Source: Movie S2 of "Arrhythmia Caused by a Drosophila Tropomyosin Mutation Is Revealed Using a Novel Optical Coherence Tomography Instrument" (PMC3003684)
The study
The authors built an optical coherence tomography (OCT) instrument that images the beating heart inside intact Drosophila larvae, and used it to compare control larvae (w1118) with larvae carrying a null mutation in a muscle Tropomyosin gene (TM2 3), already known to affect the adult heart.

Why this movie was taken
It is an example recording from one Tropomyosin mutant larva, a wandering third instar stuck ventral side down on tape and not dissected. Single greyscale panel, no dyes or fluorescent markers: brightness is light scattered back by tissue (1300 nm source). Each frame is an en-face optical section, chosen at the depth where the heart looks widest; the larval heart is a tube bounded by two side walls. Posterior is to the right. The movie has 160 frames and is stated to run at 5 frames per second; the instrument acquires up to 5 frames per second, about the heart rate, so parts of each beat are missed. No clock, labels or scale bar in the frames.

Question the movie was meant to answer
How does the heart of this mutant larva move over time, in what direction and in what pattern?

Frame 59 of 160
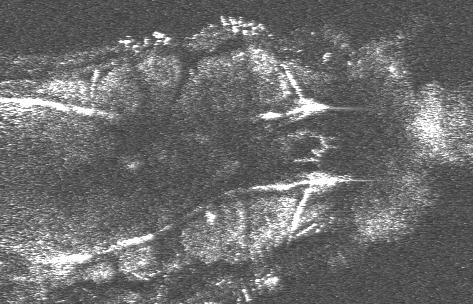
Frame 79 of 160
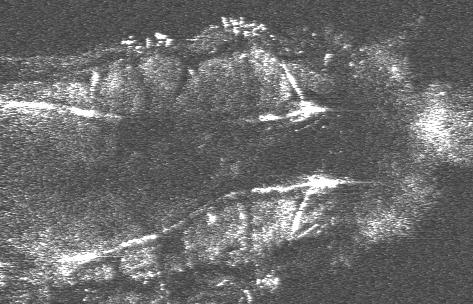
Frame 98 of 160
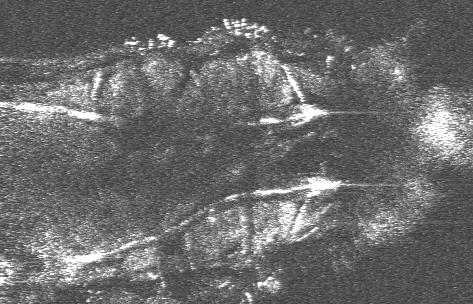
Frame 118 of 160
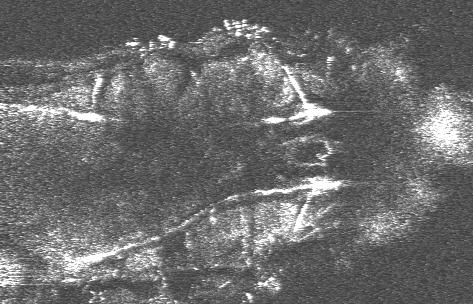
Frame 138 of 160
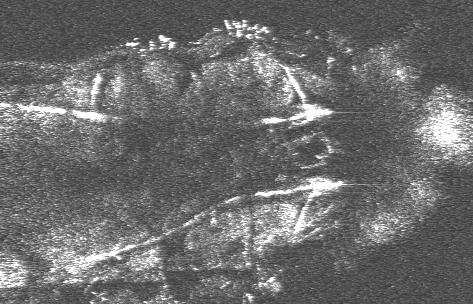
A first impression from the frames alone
Slow slip of the beat runs one way, while abrupt slips all run the other way. Frames and notes: the contracted ring falls on every third sample. From about frame 59 to 98 it passes gradually to the next sample class: the ring at 59 opens while the broad ring at 60, 69 and 78 tightens into the ring at 87, 96 and 105. The abrupt slips (44 to 46, 105 to 107, about 110 to 112, 147 to 149) bring a contracted form after two samples instead of three, so they move the ring to the previous class. A constant rate slightly off the sampling would slip in one direction only. Inference: there are two consistent readings. With one beat per 0.6 s, the beat is slightly slow and is interrupted by early beats. With two beats per 0.6 s, the beat is slightly fast and is interrupted by short delays of about 0.1 s. Either way, a smooth drift with sudden resets is more specific than general irregularity, and it could point to pacemaker or conduction faults. The earlier notes did not compare the two directions.

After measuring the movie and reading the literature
Mutant larva's heartbeat slips; control keeps time
Filmed at about five frames a second, one control fly larva's heart drifts steadily against the camera as a constant rhythm should, while one mutant's rhythm also jumps nine times the opposite way, which could be brief hesitations but could partly be lost frames.

What cannot be tested comes first: the file has no time stamps, faster recording or Doppler trace, so lost frames and the true heart rate remain open.

The larval heart beats at nearly the rate at which the instrument takes pictures, so the movie acts as a stroboscope. A regular heart should seem to drift slowly in one direction. The one control movie does so: of 39 intervals between contractions, 36 are three frames, three are four and none is two, and one constant frequency fits almost as well as a free phase (R2 0.82 versus 0.86).

The one testable mutant movie does not. Between about frames 60 and 90 its ring passes smoothly to the next frame class, as in the control. Yet nine of 53 intervals are two frames long, moving it the other way. The reader's observation stands with changes: more slips exist than listed, the drift is intermittent and stops before the slip at 105, and one interval, 121 to 128, is long. Three of the nine slips accompany body movement, which the authors already link to slowing.

Hesitation is my preferred reading, at about 60%. The authors' rates centre near 190 per minute, making two beats per three frames the natural choice. Sorting the control on that basis makes the rear contract first, as the authors describe, and the other choice reverses it, although column timings are not perfectly ordered. Backward slips are then delays, and the long gap fits. No single beat is resolved, and the cause is untested.

Lost frames are the main rival, at about 18%. Deleting a control frame gives a one-third-cycle step in the same direction, and the mutant steps are close enough to thirds that size does not exclude it. Against it are the long gap, two successive wide frames at 109 and 110, and lumens filled with bright tissue: four of six slip-ending beats outside movement exceed all 40 ordinary beats. But two of six do not, frame 49 is bright without a slip, the test was chosen after looking, and not every phase of ordinary beats was sampled.

The paper reports irregular beating and long pauses, but uses this movie only for chamber shortening and plots none of its timing. It found irregular rate equally often, 11%, in controls and mutants, which speaks against a mutant trait. Mutant movie S3 was too irregular to test. This is a finer view of known irregularity in one animal; recording at 50 frames per second or more, with time stamps, would decide it.

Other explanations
1. Lost frames as the whole cause (about 18%). Deleting one frame from control S1 gives a step of about -1/3 cycle, the same direction. The observed -0.55 to -0.6 over two slips and -0.25 to -0.3 over one are near -0.67 and -0.33, and control residuals reach 0.13, so step size does not exclude it. Against: the long, mostly open gap 121-128; frames 109 and 110 both wide; filled lumens at 130, 135 and 149. Weakness of that last point: 4 of 24 phase bins were unsampled in the smooth stretch, so a never-sampled ordinary phase is possible. Speckle correlation had no power (0.41 at lag 1, 0.43 at 3, 0.39 at 5). No duplicate frames. Uneven frame timing is likewise untested.
2. Early beats on a 1.67 Hz heart (about 14%). For: two-frame intervals look early. Against: 100/min is at the edge of the reported range; reverses the control's wave; the long gap needs another event.
3. Other, including a change of contraction mode without a timing change (about 8%). A switch to the paper's chamber-shortening beats could also accompany delays and fill the lumen; untested.
4. Body movement explains up to three of nine slips (44-59), and resembles the paper's crawl-linked slowing; no displacement is seen at the other six.
5. One constant aliased frequency: disfavoured by nine two-frame and one seven-frame intervals against smooth drift the other way.

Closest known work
Nearest: PMC3003684 (source, opened): same mutant, irregular beat and pauses; it scores pauses over 2 s and does not analyse phase. What is left as new is only the finer timing in one movie. PMC12965717 (opened at passages): raised arrhythmia index by OCT in adult flies on high-fat diet, with posterior cardiac neurons; different stage and cause. PMC5459509 (opened at passages): arrhythmicity in adult sei mutants; different gene and stage. PMC4758921 (opened at passages): dissected larval hearts near 159-189 beats/min, supporting about 3 Hz. PMC6447591 (opened at passages): OCT beat counting in adult flies, 4-6 beats/s; no slips. PMC6789470 (opened at passages): larval rate falls after dissection; no matching pattern found. PMC7720908 (search abstract only): temporal aliasing in microscopy. No paper found in these searches describes opposed drift and slip in an aliased larval heart movie.

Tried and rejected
First polar profile was centred on the trachea, discarded and redone. Speckle correlation cannot detect lost frames. Step size, first thought to exclude lost frames, does not: the difference from one-third steps is within control residuals. Frames 43-58 were left out of the phase fit. Deleting two adjacent control frames gives an apparent +1/3 step, so direction is only known modulo a cycle. The phase loss over 122-135 is not used as a number. Phases assigned to the filled-lumen frames disagree (0.17-0.50), so they are not placed within the beat. A Fisher test of 2- versus 4-frame intervals (p = 0.014) is not used: intervals within a larva are not independent and there is one larva each. Column phases printed with inverted sign were corrected in a check.

